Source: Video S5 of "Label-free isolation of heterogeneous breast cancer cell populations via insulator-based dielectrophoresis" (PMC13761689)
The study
The authors built a PDMS microchannel in which sheath flow focuses a cell suspension to the centre before a constriction lined with triangular insulating structures. An AC voltage from external platinum electrodes makes a non-uniform electric field there. They test how different human cell types move in it.

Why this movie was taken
It is the field-on recording of the DEP region for the most complex sample, cancer cells mixed 1:1 with blood mononuclear cells (PBMCs); a field-off recording is its counterpart. Green: MDA-MB-231 cells (LifeAct-GFP, mesenchymal-like). Red: MCF-7 cells (mCherry, epithelial-like). Blue: PBMCs (stained with Calcein Blue for three-colour work). Colours are pseudocolours. Single panel; the triangular structures and constriction exit are at left, and flow runs left to right. Stated operating field: 210 V RMS, 8 kHz. Fifty frames; colour channels were taken one after another, about 2.6 s between frames of the same channel, so a cell may not be followable between frames. No clock is printed. Scale bar 100 µm.

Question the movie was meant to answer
With the field on, what sideways positions do the three cell types take after leaving the constriction, and do they differ?

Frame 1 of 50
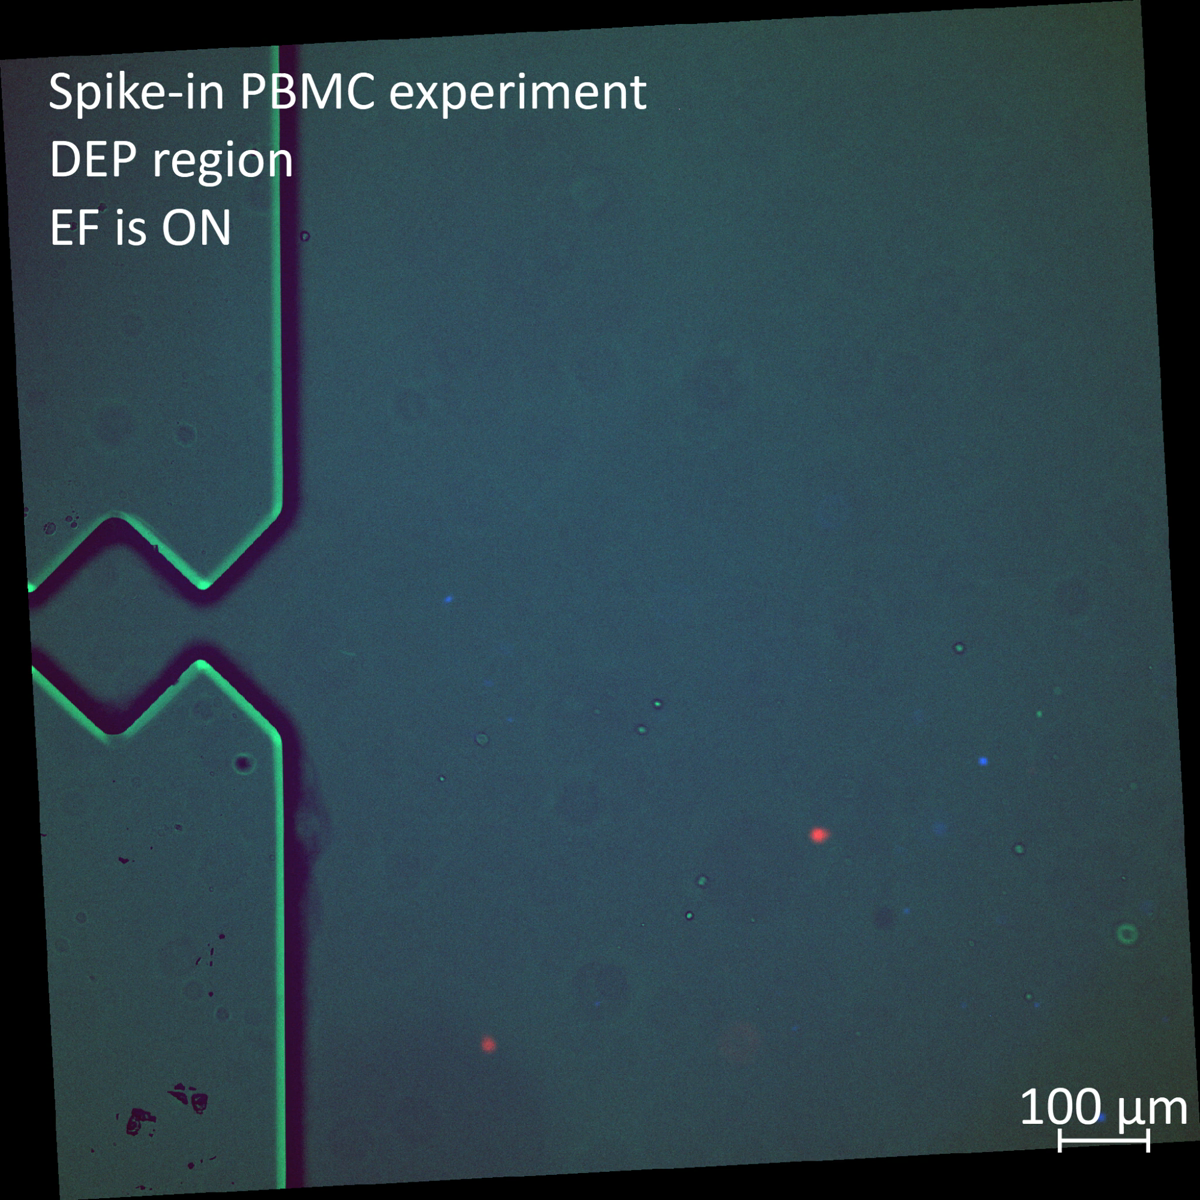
Three human cell types in suspension are being sorted by how their bodies polarise: mesenchymal-like MDA-MB-231 cells (LifeAct-GFP, which binds F-actin but serves here as an identity tag), epithelial-like MCF-7 cells (mCherry) and PBMCs (Calcein Blue). At kilohertz frequencies an intact plasma membrane acts largely as an insulator around a conductive cytoplasm. In other DEP work, the force scales with cell volume, and it turns from repulsion to attraction above a crossover frequency that falls with cell radius and membrane folding, so large, folded tumour cells are attracted first (PMC3980488). Between the insulating tips, where the field is most non-uniform, cells should be pushed toward or away from the tips; the widening outlet then spreads small displacements into larger sideways separations.

The field is already on and cells are sparse. Two MCF-7 cells lie far to one side of the constriction axis, roughly 230 and 460 µm away. A ring of LifeAct-GFP far downstream, about 340 µm off on the same side, is probably a defocused MDA-MB-231 cell. One small PBMC signal sits near the axis past the exit and another about 150 µm off on the MCF-7 side, but a third compact one lies about 540 µm out, so a small cell can also travel far to the side. Several small, sharp dots are unassigned particles.

The shared one-sided offset could reflect asymmetric flow as well as DEP, so this frame alone does not show sorting.

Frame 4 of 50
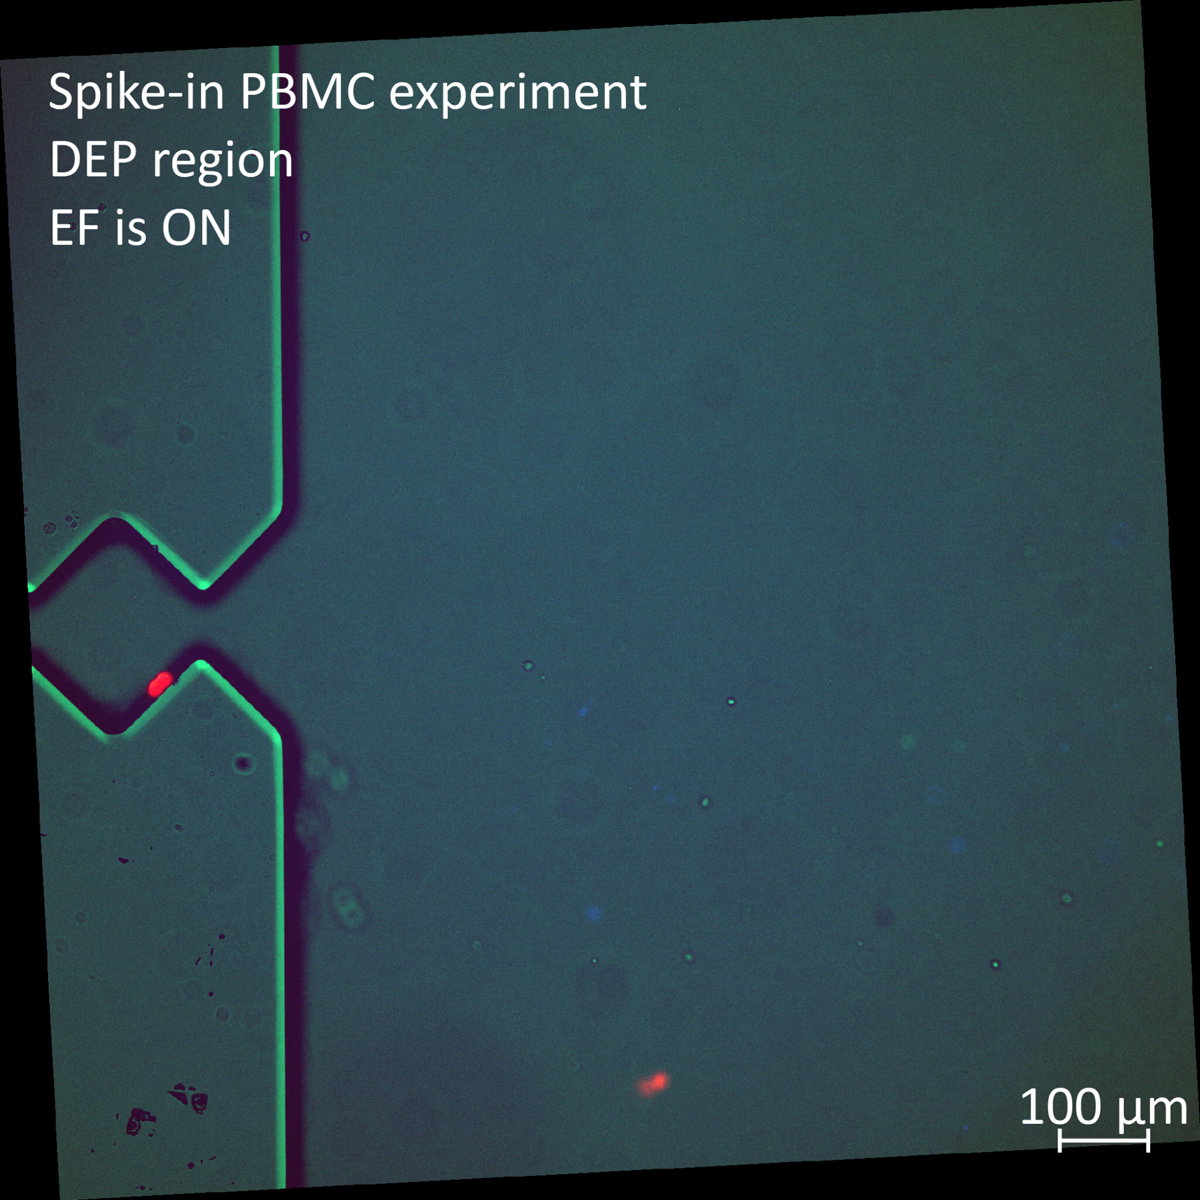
The cancer cells are now leaving the constriction along one insulator wall, as expected if polarisation pulls them toward the high-field tips (positive DEP). An intense MCF-7 signal lies against the flank of the last triangle, just upstream of its tip; its two-lobed outline suggests a touching pair. Another elongated MCF-7 signal lies downstream, about 505 µm off axis. In the field-off recording of the same mixture no labelled cell reaches a tip flank or the outlet wall, so contact with these surfaces depends on the field.

MDA-MB-231 cells can now be recognised: one frame earlier, two compact LifeAct-GFP signals hugged the outlet wall, roughly 295 and 550 µm off axis, and a broad, defocused one lay about 385 µm out in the open outlet. The wall pair has gone, so those cells were probably carried on rather than adhering. The pale two-lobed outlines near the wall now carry little or no net LifeAct-GFP, because this channel also outlines unlabelled objects, and they should not be counted.

Most faint PBMC signals lie closer in, about 95–315 µm out, with one near 550. The PBMCs' lean to the same side need not be DEP, because the field-off stream leans that way too. The two cancer types cannot yet be told apart by position.

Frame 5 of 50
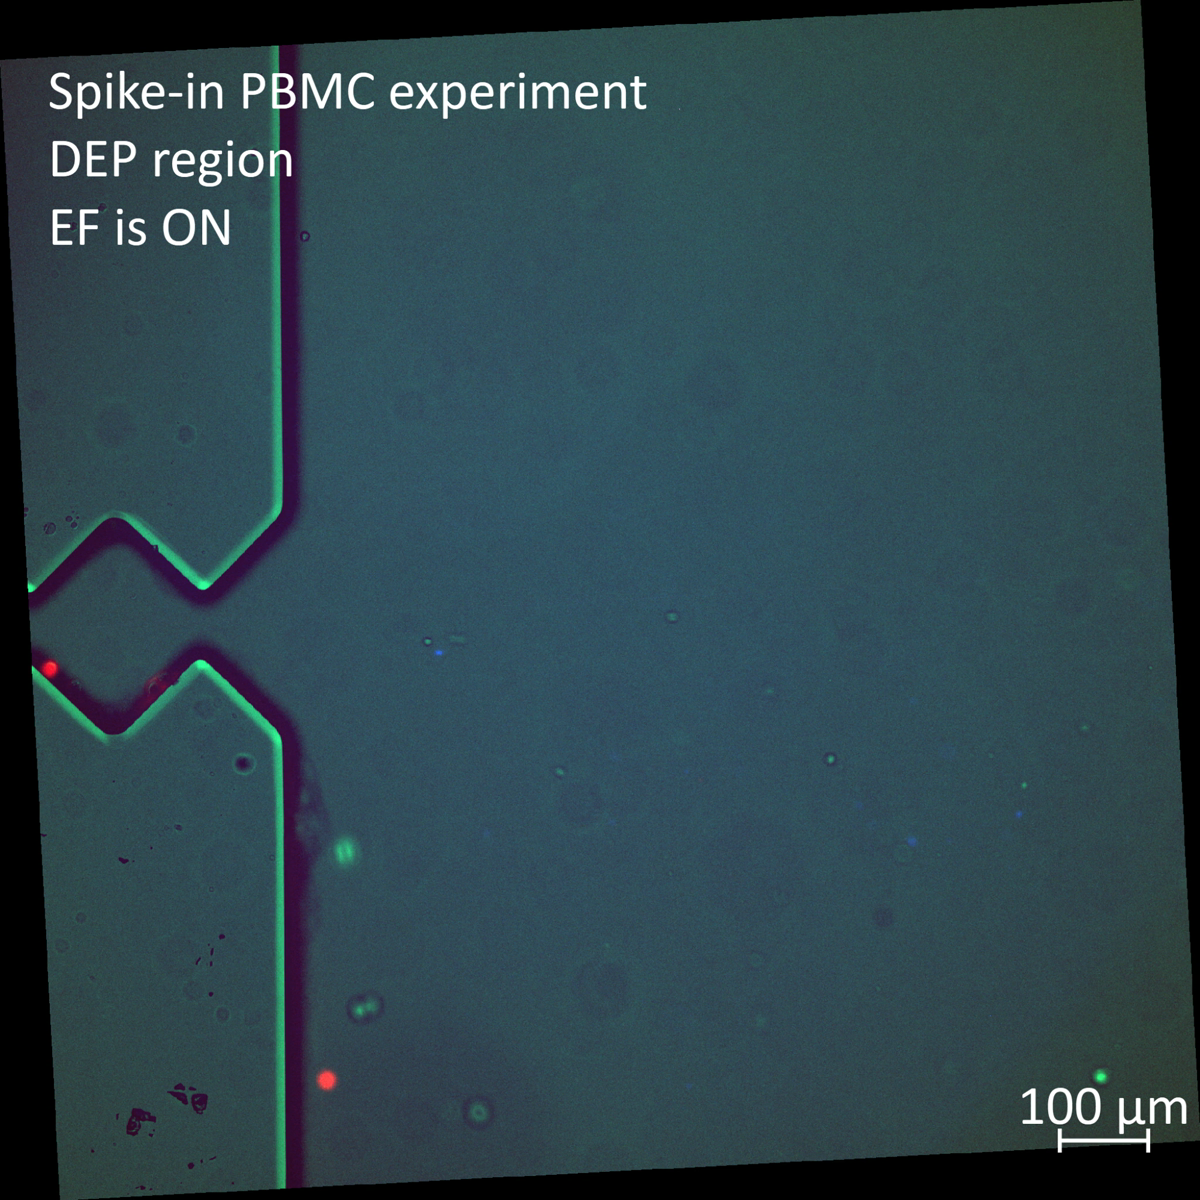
An MCF-7 pair held against the last tip has just been permeabilised: its mCherry has fallen by about 80% in one frame interval, leaving two hollow outlines in nearly the same place, and a thin stream of mCherry runs from them along the flank, around the outlet corner and down the outlet wall for more than 600 µm. Soluble protein escaping through a breached plasma membrane would do this. The strong field at the tip is the likely cause, since the voltage induced across a membrane rises with cell radius and local field (PMC3980488). The stream also traces the streamline that cells released at this tip would follow, straight down the slow layer beside the wall.

Cancer cells continue to use that path. One MCF-7 cell now sits on the flank of the upstream triangle; another is in the outlet close to the wall, about 500 µm off axis. An MDA-MB-231 cell lies just off the wall about 250 µm out, and a compact one far downstream about 495 µm out. Two other outlines, about 420 and 535 µm out, carry no net LifeAct-GFP and are not MDA-MB-231 cells. The clearest PBMCs lie only about 30–240 µm out, which fits a weaker force on them.

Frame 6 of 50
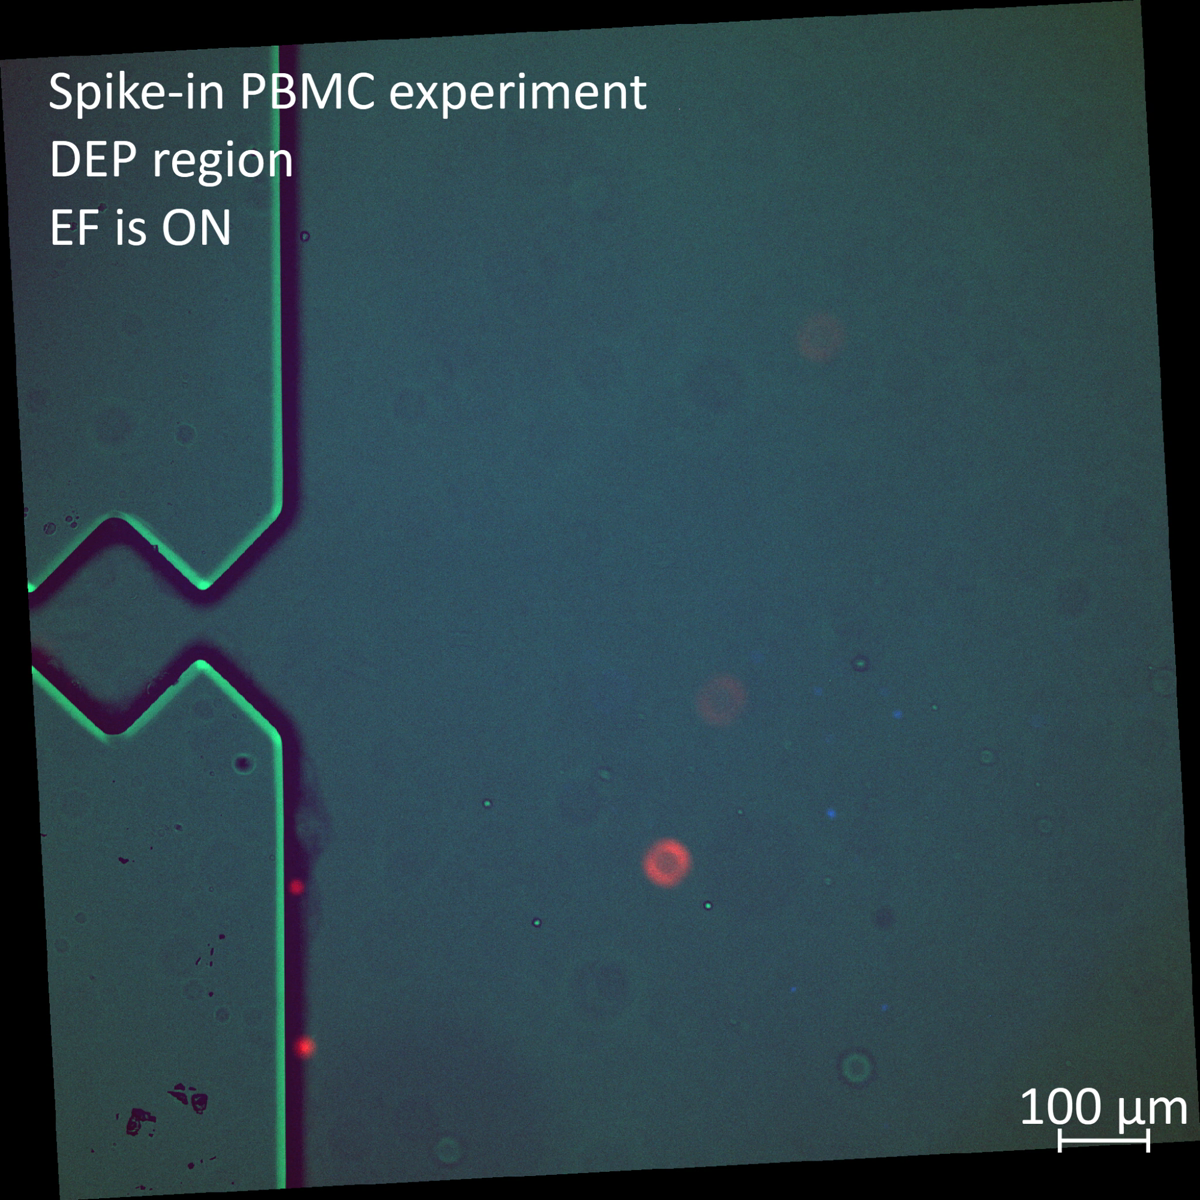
The leaked mCherry is washing out: nothing remains at the last tip, and only a weak haze lingers on the far part of the outlet wall. The permeabilised pair has also left the flank, so it was not firmly stuck there.

MCF-7 cells now occupy more than one path. Two compact mCherry signals lie against the outlet wall, about 290 and 465 µm off axis, as expected for cells drawn to the tips and released into slow flow beside the wall. Three large mCherry rings lie farther into the outlet. The brightest is about 260 µm out on the usual side, a fainter one about 85 µm out, and the faintest about 315 µm out on the opposite side. They are probably defocused MCF-7 cells at another depth, where flow and DEP history may differ; their ring size is not cell size.

The clearest PBMCs lie about 100–210 µm out, but two faint ones reach roughly 400–420 µm, weakening the simple size-based separation. No MDA-MB-231 cell is clear enough to place.

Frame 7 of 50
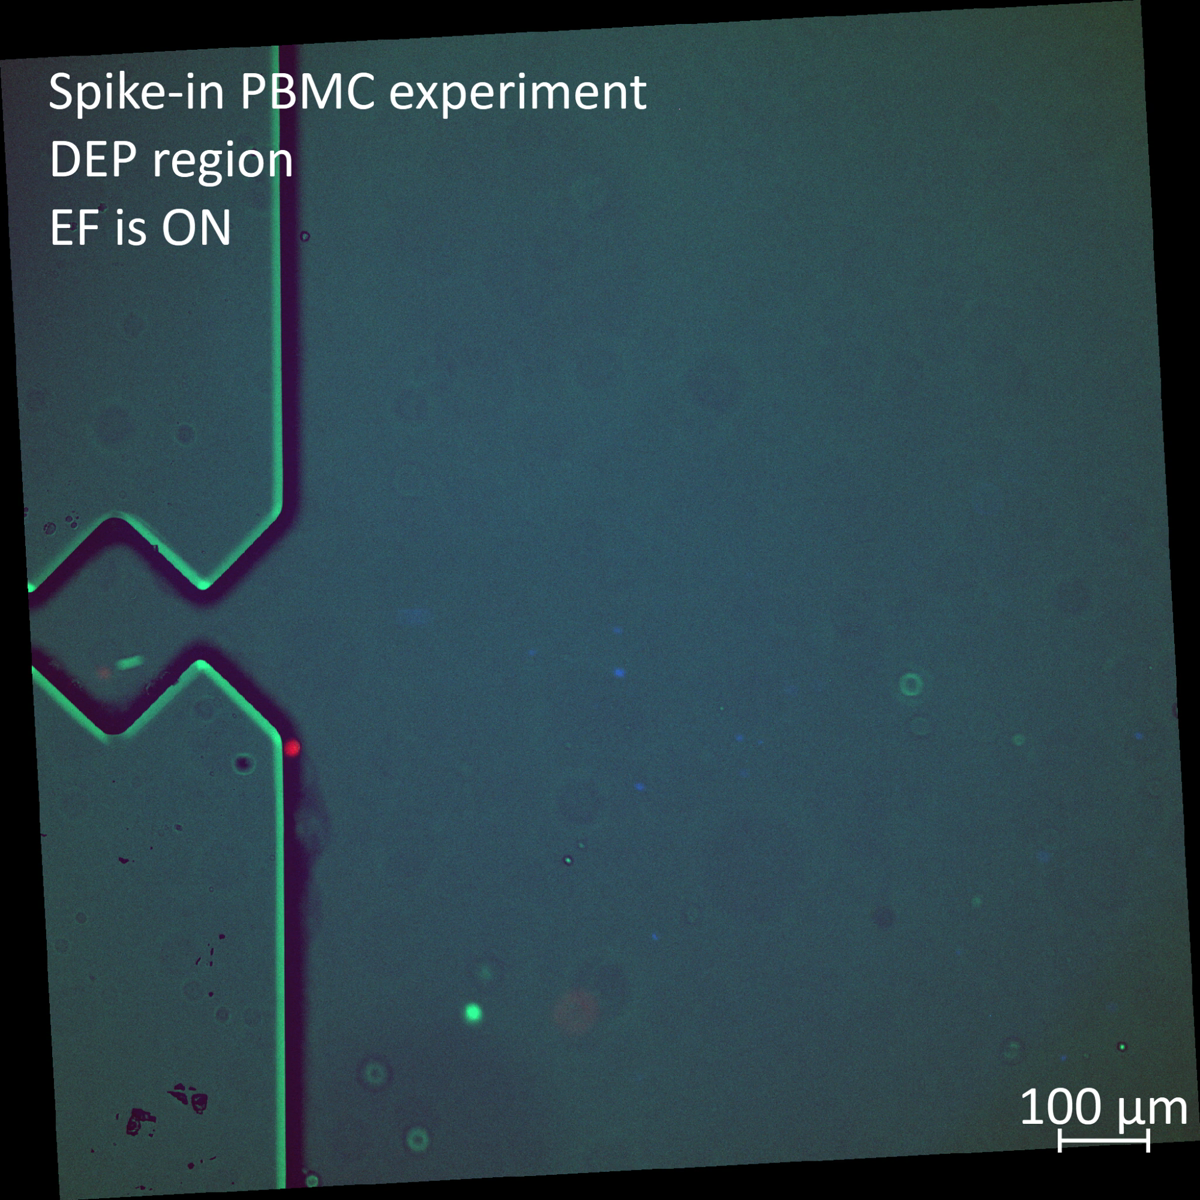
The cancer cells are again on the most sideways-displaced paths, and the displacement is already present inside the constriction. Between the last two triangles, an MDA-MB-231 cell appears as a short LifeAct-GFP streak about 40 µm off axis on the usual side, probably blurred by fast flow, with a dim mCherry signal beside it. This fits DEP drawing cells toward that row of tips, but also off-centre focusing upstream.

In the outlet, a compact MDA-MB-231 cell lies about 440 µm out and a dim, defocused MCF-7 cell about 435 µm out, so the two cancer types overlap. Another MCF-7 cell is rounding the outlet corner against the wall; its 140 µm offset is probably not its final one, so positions should be compared at similar downstream distances. There, most PBMCs lie between the axis and 185 µm, with one near 350 µm, restoring some support for weaker deflection of small cells.

The earlier wall-side MCF-7 cells are gone, arguing against firm adhesion.

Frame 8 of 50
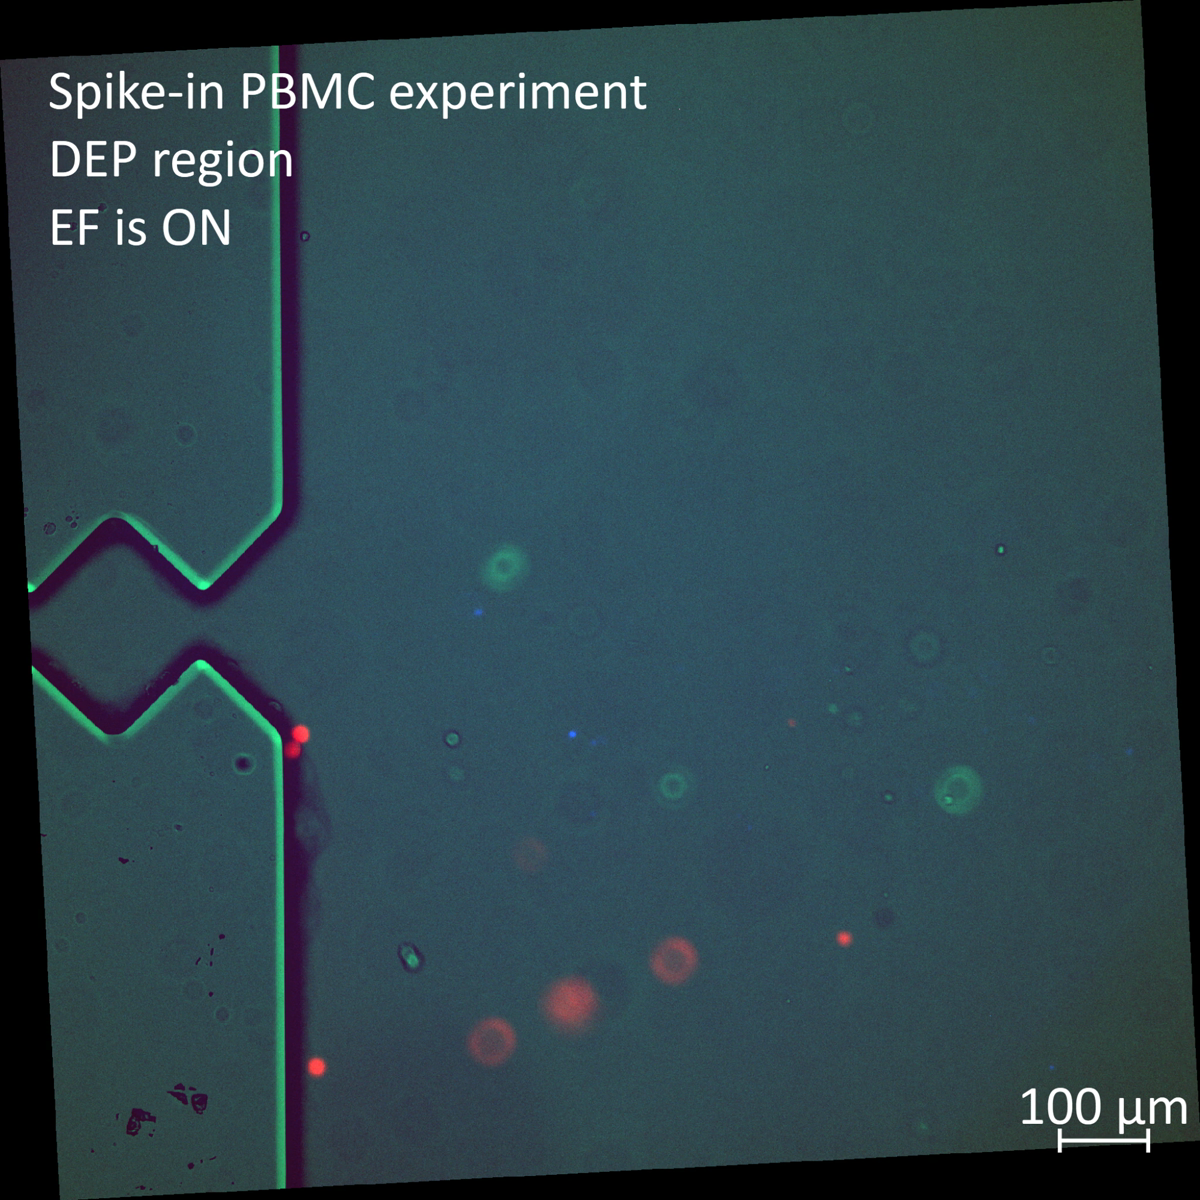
MCF-7 cells now arrive as a group and take the outermost paths, giving the first hint that the two cancer types differ. One compact mCherry cell lies against the outlet wall about 485 µm off axis. Three defocused ones farther out sit about 455, 415 and 370 µm off, and a compact cell beyond them about 345 µm. The outlet flow fans outward, so this inward-sloping row is unlikely to be one streamline. It is more probably a batch released together, in which cells nearer the axis ride faster flow and get farther while the one at the wall lags. MDA-MB-231 cells, seen as broad LifeAct-GFP rings, lie closer in: two about 180 µm out, one about 65 µm on the opposite side. Different depths, and the MDA-MB-231 cell at 430 µm last frame, keep this tentative.

An MCF-7 cell remains at the outlet corner, now touching a second. The first has probably paused there, held by weak adhesion, slow flow or residual DEP. A faint haze of mCherry trails from the pair down the wall, so at least one of them is probably leaking.

Most clear PBMCs stay within about 210 µm, but one faint signal far downstream reaches about 485 µm.

